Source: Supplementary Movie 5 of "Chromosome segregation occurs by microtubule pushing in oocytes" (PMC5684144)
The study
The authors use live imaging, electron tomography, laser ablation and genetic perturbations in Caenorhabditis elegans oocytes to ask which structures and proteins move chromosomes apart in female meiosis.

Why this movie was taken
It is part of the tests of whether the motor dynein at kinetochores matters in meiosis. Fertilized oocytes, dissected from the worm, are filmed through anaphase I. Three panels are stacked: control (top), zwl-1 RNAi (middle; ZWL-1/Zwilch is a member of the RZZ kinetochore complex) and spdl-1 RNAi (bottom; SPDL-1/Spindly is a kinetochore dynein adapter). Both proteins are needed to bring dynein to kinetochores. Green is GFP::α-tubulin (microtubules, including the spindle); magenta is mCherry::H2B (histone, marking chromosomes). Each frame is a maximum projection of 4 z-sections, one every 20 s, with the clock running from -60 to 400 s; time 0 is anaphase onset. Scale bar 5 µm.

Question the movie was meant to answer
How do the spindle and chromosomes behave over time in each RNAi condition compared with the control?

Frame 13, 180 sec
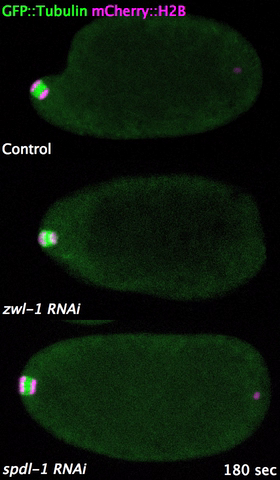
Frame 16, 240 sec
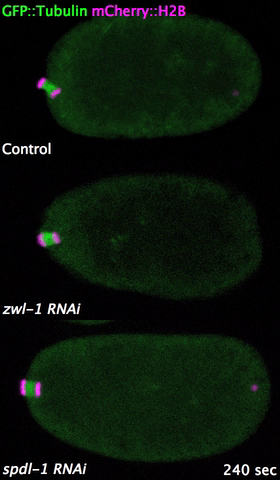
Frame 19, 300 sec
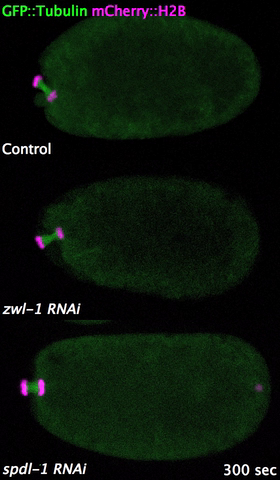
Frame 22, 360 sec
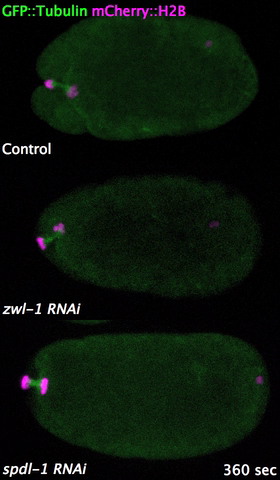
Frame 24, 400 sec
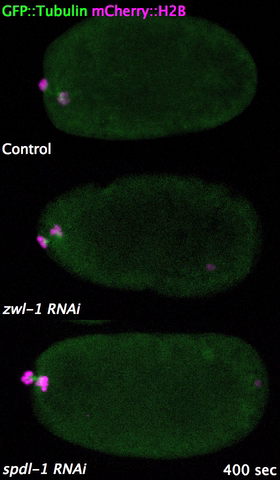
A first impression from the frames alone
Faint tubulin wisps and foci appear in the cytoplasm during midzone elongation. Seen: from about 180-240 s small, short-lived tubulin specks, curls and streaks appear far from the spindle. Examples are mid-cytoplasm in the control (180-280 s), the zwl-1 centre and then near its spindle (240-280 s), and the spdl-1 centre at 240 s and posterior half at 340-400 s. The cytoplasm looks more uniform before anaphase. The notes do not describe them. Inference: the oocyte may become permissive for acentrosomal microtubule assembly as it passes through anaphase, perhaps as cell-cycle kinase activity falls or as tubulin leaves the spindle. They could instead be cytoplasmic bundles gathered by streaming, or always present and only drifting into the four planes. Timing shared across conditions argues against an RNAi effect.

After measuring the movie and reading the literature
Brief tubulin wisps deep in some anaphase oocytes
In some worm eggs, including untreated ones, short-lived tubulin wisps appear deep in the egg and far from the spindle while the chromosomes are pulling apart; what they are and what makes them appear was not tested.

Tests that would decide what these structures are (growing-end imaging, an ER or soluble-GFP control, full-depth stacks, delayed anaphase) cannot be run on these files, and most panels show no convincing burst. So mechanism is open.

What is seen: C. elegans oocyte spindles hold most visible tubulin at one end of the egg. In all 3 oocytes of this movie, faint tubulin specks, curls and threads also appear deep in the cytoplasm, far from the spindle. Detected bright area in the deep interior rises from 0-17 px to 29-121 px in the control at 200-280 s, from 0-8 px to about 100 px in zwl-1 at 240-280 s, and to 51 and 86 px in spdl-1 at 240 and 340 s; dark-polarity area is 0-5 px in those frames. Skewness in a fixed box agrees. Injected spots of 0.6x background are recovered 90% and 100% of the time in control and spdl-1 but 18% in zwl-1, so early absence is least secure there. Late-versus-early circular-shift ranks are only 3/24, 3/24 and 1/24.

How general: in four other tubulin movies, 3 of 14 panels are convincing (Movie 6 control, Movie 7 control, bmk-1 deletion), giving 6 of 17 overall, 4 of 10 sensitive panels and 3 of 5 controls. The Movie 8 control has more hits early than late, and Movie 3's control is nearly empty. RNAi is therefore not required, but the foci are not universal in four planes.

Timing: bmk-1 elongates early and has early foci, which hints at a link to stage. It is one oocyte. The Movie 6 control shows foci late relative to its chromosome separation, and spdl-1 foci return at 340-400 s, so a single window at the anaphase A-to-B transition is not established.

Interpretation: threads and branches suggest microtubules. New assembly, gathering of existing microtubules by streaming or shape change, and soluble tubulin in ER-bounded spaces all remain possible. Deep signal rises in two oocytes but not spdl-1, so tubulin release is not consistently supported. Dynein dependence cannot be judged.

Print: the source paper does not mention the foci in the text read, and Supplementary Fig. 3, which shows this experiment, is cropped to the spindle. The nearest paper opened, PMC10569601, counts sub-cortical microtubule foci in anaphase B; deep cytoplasmic microtubules are cited in PMC11288632. Only the deep, transient appearance is left as possibly new, within a search limited to open papers read in passages.

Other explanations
1. Existing cytoplasmic microtubules gathered by streaming or by shape change at polar body extrusion (about 30%). For: such microtubules and streaming are established; peripheral green is granular from the start; the anterior end changes shape at the same time. Against: foci appear mid-cytoplasm within one 20 s frame, though motion in z would do the same.
2. Soluble tubulin in organelle-poor or ER-bounded spaces (about 15%). For: soluble tubulin concentrates in an ER-enclosed volume and ER disperses at anaphase I. Against: threads and branched shapes.
3. Always present and drifting through four planes (about 15%). For: most panels show no burst and timing varies; Movie 8 control has as many hits early as late. Against: 3 of 3 quiet-then-burst time courses in this movie.
4. Noise, compression or display (under 5% for this movie). Against: near-zero dark-polarity area during the burst and persistence over adjacent frames. For: in Movie 7 control, dark area was 110-118 px at 210-225 s under one mask, though 0 under the other.
5. RNAi effect: not needed, since 3 of 5 controls show it; not quantified between conditions.
6. Dynein dependence: cannot be judged. dhc-1 ts at 26 °C shows none but with 33% sensitivity; aspm-1+dhc-1 shows small hits.

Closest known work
PMC10569601 (opened, passages), nearest: GFP::TBB-2 in ex utero oocytes, sub-cortical microtubule foci counted over anaphase B of meiosis I. Same: tubulin foci away from the spindle at this stage. Differs: surface-most planes; central planes described only as modestly enriched near the surface. Left as new: deep location and transient appearance. Its movies were not viewed.
PMC11288632 (opened, passages): cites cytoplasmic microtubules throughout the meiotic embryo, streaming, and ER dispersal at anaphase I. So deep microtubules as such are known; no anaphase burst in the passages read.
PMC11222656 (opened, passages): soluble tubulin concentrated in an ER-enclosed spindle volume; bears on rival 2.
PMC7571700 (opened, passages): no significant cortical microtubule change detected in cls-2 mutants.
PMC13245919 (opened, passages): cortical linear elements interact with microtubules and ER and vanish in mid-anaphase I; not tubulin foci.
PMC12516129 (not opened, abstract opening only): centrosome-independent asters in frog egg extract.

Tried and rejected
A first detector with a shallow mask was swamped by granular periphery; replaced by deep-interior masks with dark-polarity controls. Not counted as negatives: Movie 6 bottom panel (masking failed; a fixed box showed none), Movie 7 cls-2 3A panel (0% recovery of injected spots), dhc-1 ts at 16 °C (dark hits up to 125 px exceed bright hits). Circular-shift ranks for the other panels were also unimpressive: Movie 6 control 5/21, Movie 7 control 9/32, Movie 8 control 7/24, bmk-1 11/24 (the fixed late window starts after part of its burst), aspm-1+dhc-1 12/24. Chromosome-separation tracking failed late in several panels, so staging also uses spindle shape by eye. Red/green correlation (0.54-0.70 in all panels) was discarded as probable compression; a red-channel test of the foci was therefore not obtained. Dynein::GFP Movie 4 has mostly peripheral puncta throughout and cannot test tubulin foci.

